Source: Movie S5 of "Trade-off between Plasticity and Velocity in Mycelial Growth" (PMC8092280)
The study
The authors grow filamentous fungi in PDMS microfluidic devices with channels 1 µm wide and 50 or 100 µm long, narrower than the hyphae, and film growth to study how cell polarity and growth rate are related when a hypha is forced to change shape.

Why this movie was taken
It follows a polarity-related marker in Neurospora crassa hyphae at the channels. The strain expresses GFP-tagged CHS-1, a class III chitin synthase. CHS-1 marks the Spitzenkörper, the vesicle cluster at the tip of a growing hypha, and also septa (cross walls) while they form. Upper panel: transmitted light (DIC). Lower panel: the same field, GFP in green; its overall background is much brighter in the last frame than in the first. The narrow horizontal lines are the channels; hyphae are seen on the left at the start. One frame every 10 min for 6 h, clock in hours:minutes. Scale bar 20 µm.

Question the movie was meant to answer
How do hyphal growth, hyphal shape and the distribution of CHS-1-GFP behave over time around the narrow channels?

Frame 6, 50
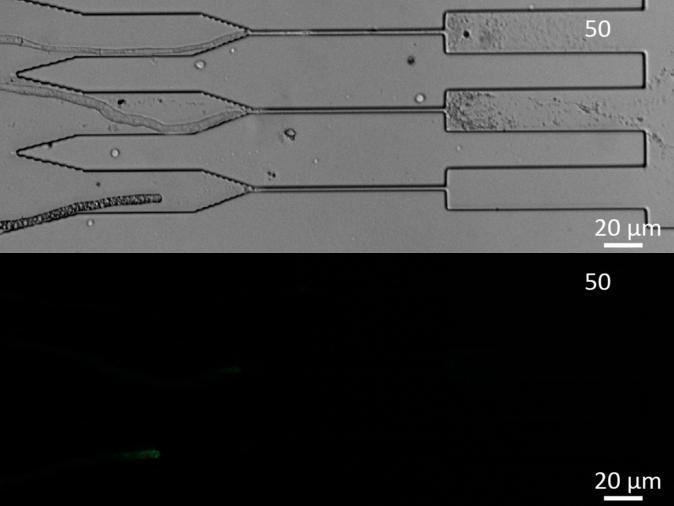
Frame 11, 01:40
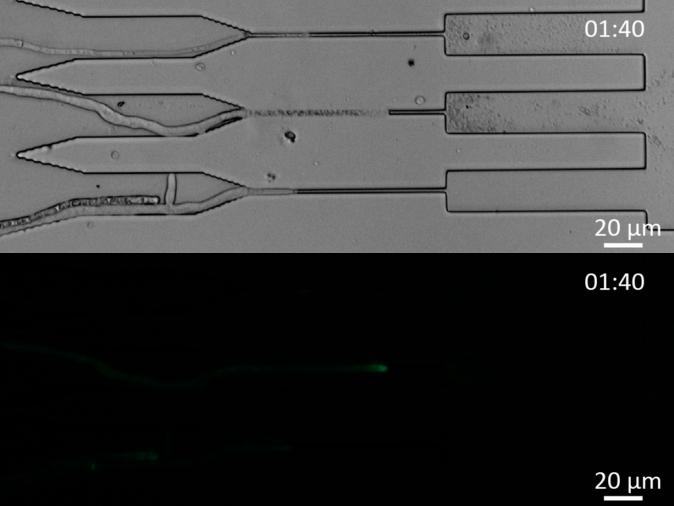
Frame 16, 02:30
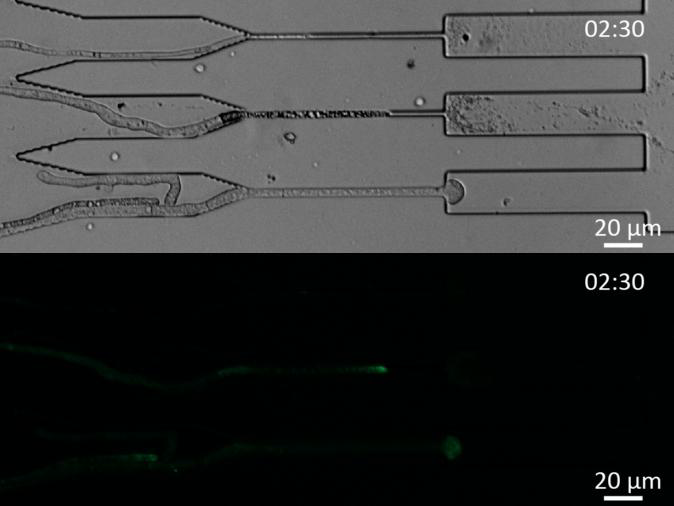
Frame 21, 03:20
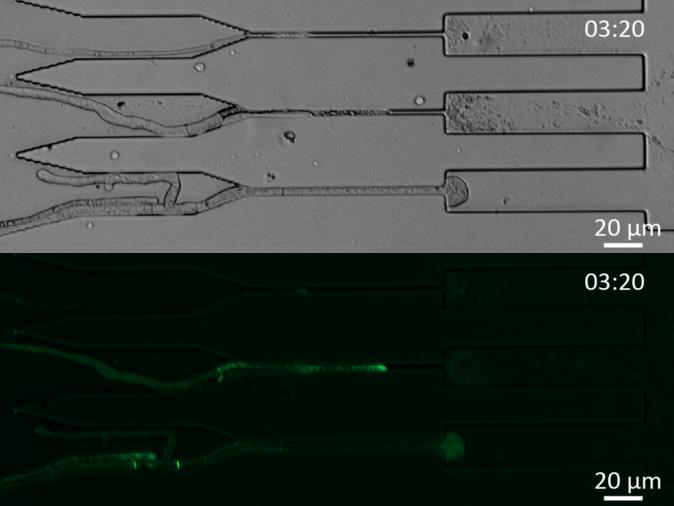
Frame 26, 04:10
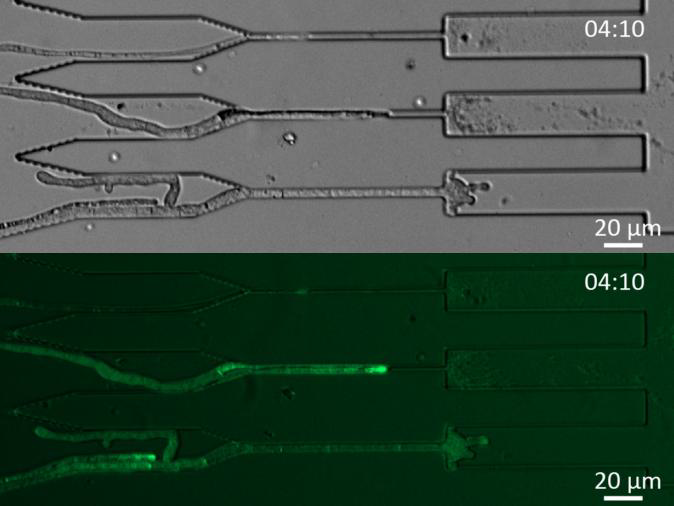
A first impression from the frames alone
Two distant tips of one hypha stall together, so the loss of fast growth may not be local to the exit. Seen: the main tip reaches the exit at 02:00, barely protrudes by 02:10, then swells. The lateral branch, unconfined and growing back along the entry chamber, extends quickly until about 02:10 and then nearly stops. Both later make small slow outgrowths (branch side bud by about 03:20, bulb lobes from 03:30). Inference: a hypha-wide change, such as a drop in turgor, bulk flow, calcium state or general health, could stop both tips. That competes with the reading that leaving the channel itself disrupts polarity. Septum building near the branch base and in the channel starts in the same period and may belong to the same switch.

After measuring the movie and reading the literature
Two distant fungal tips slow down minutes apart
In one mould hypha filmed once, the tip leaving a narrow channel and a free side branch far behind it both lost their fast growth within about 20 minutes, but the film cannot show whether one caused the other, whether something hit both, or whether it was chance.

This rests on one event: 1 of 1 hypha with both a free branch and a tip leaving a channel. The decisive tests (faster filming, flow, calcium or turgor readout, free control tips, repeats) could not be run, so the cause is open.

The hypha sent its main tip through a 1 µm channel while a side branch turned back into the open entry chamber. The first reader saw both tips stall together and asked whether the whole hypha had changed state.

Both stalls are real. The branch advances about 30, 17, 4 and 0 µm in successive 10-min steps from 01:50 to 02:30, then stays within a few pixels until about 04:30; the detector found nothing in frames 2-10, before the branch existed. The main tip runs at roughly 220-270 µm/h in the channel, reaches the exit by 02:00 and shows only a nub at 02:10 (11, 16).

How closely they coincide is less clear. The main tip pauses in 02:00-02:10, while the branch still adds 17 µm but is already slowing. The bulb gains most area at 02:20-02:30, when the branch stands still (27). Against a clean order, the bulb's forward extension is already fast at 02:10-02:20 (16, 21). The offset is one frame or less. Continued swelling to about 03:10 without visible collapse fits a simple pressure loss poorly but does not measure pressure.

Two details need correction. The side bud is present by 02:10, not 03:20 (1, 5). CHS-1 spots at septum sites follow the moving tip from 01:40, about 110-130 µm behind it (35), so early septation is ordinary. One septum does lie between the two tips by 02:10.

Field-wide decline is not excluded: no free control tip is in view, and the green background starts a steep rise at 02:30, just after the branch stops (3, 15), though that may be display or leaked light.

Other movies do not decide: 0 usable cases in 4 opened (12-14, 17, 18, 28, 29). By eye, S3 tips near a new bulb keep creeping, which leans weakly against a general stop.

The paper plots this main tip, 245 µm/h in the channel and 7.5 after (Fig. 2E), and explains the bulb locally (20, 26). I found no mention of the branch's stop in the text, Fig. 2 or Fig. S1. The nearest opened literature is cytoplasm reallocation between sibling branches (39), where one wins; here both slow.

My judgement: a real but single pairing, most likely two loosely linked events. It does not overturn the local explanation. Several branched hyphae filmed fast, with free branches as controls, would test it.

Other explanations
(1) Hypha-wide switch or coupling (supply, bulk flow, calcium, partition by septa): about 25%. For: both fast phases end within 02:00-02:20, first slowing in the same interval; both tips later make slow thin outgrowths; septa flank the branch base. Against: n = 1; the early septa trail the tip normally from 01:40, and pores usually stay open (established knowledge).

(2) Whole-hypha turgor drop: about 7%. Against: the bulb enlarges to about 03:10 and nothing visibly collapses (1, 16, 27). Not excluded: a softened wall can swell at lower pressure, and turgor was not measured.

(3) Field-wide decline (light, medium, temperature): about 20%. For: after 02:20 the two measured regrowths are slow (about 14 µm/h for the branch; 7.5 µm/h for the main tip in Fig. 2E); GFP panel mean, slowly rising from 1.1 to 2.6 by 02:20, climbs to 3.4 at 02:30 and 119.7 at 06:00 (3, 15). Against: the steep rise starts one frame after the branch has essentially stopped and may be display scaling, leaked light or autofluorescence; tips resume later. No free control tip, so not testable here.

(4) Imaging artefact (drift, focus): under 3%; the same branch outline persists over two hours in both focus states (5, 15, 27).

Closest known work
Nearest opened: PMC12109565 (passages): in microchannels, closely related branches of P. cinnabarinus and, to a lesser extent, N. crassa reallocate cytoplasm, one winning branch growing while siblings dry up. Left as new here: in 1 hypha both tips slow nearly together and the branch keeps its contents.
PMC8092280 (opened): same hypha, main-tip slowdown and bulb reported; branch stop not.
PMC8262946 (opened, 32): same local vesicle-overflow explanation; no branch.
PMC7481688 (passages, 31): N. crassa pauses where a channel narrows; in T. helicus networks some hyphae stop while others grow. No paired tips of one trunk.
PMC6613077 (passages, 30): in N. crassa a hypha continues unperturbed as a daughter branches into an opening. No joint stop.
PMC12069525 (passages, 40): subapical cells support extension in T. reesei; wounding, not confinement.
PMC7138781 and PMC5519613 (abstracts only, 25): many apical compartments sustain their own growth.

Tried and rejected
Radial bulb-area tracer: failed its no-bulb control (147 µm² in frame 10), so its areas were dropped; its axial values are quoted only because they count against my ordering (21). First branch detector always hit the frame edge; replaced by one with a clean control (21, 27). Rim detector unusable at 02:00-02:10, where it finds the chamber wall (27). Early septa as part of a sudden switch: not supported, they trail the tip from 01:40 (35). Branch blocked by the wall: a gap remains at 02:20 and later (5). Loss of a CHS-1 cap at the branch tip: no cap resolved before the stop either (15, 35). Turgor collapse: not supported, not excluded. Eight searches (23, 24, 25, 33, 34, 37, 38 and one set of leads read in 36, 39) found no joint arrest of a channel-exiting tip and its own branch; only seven of these are searches, the last being reading.

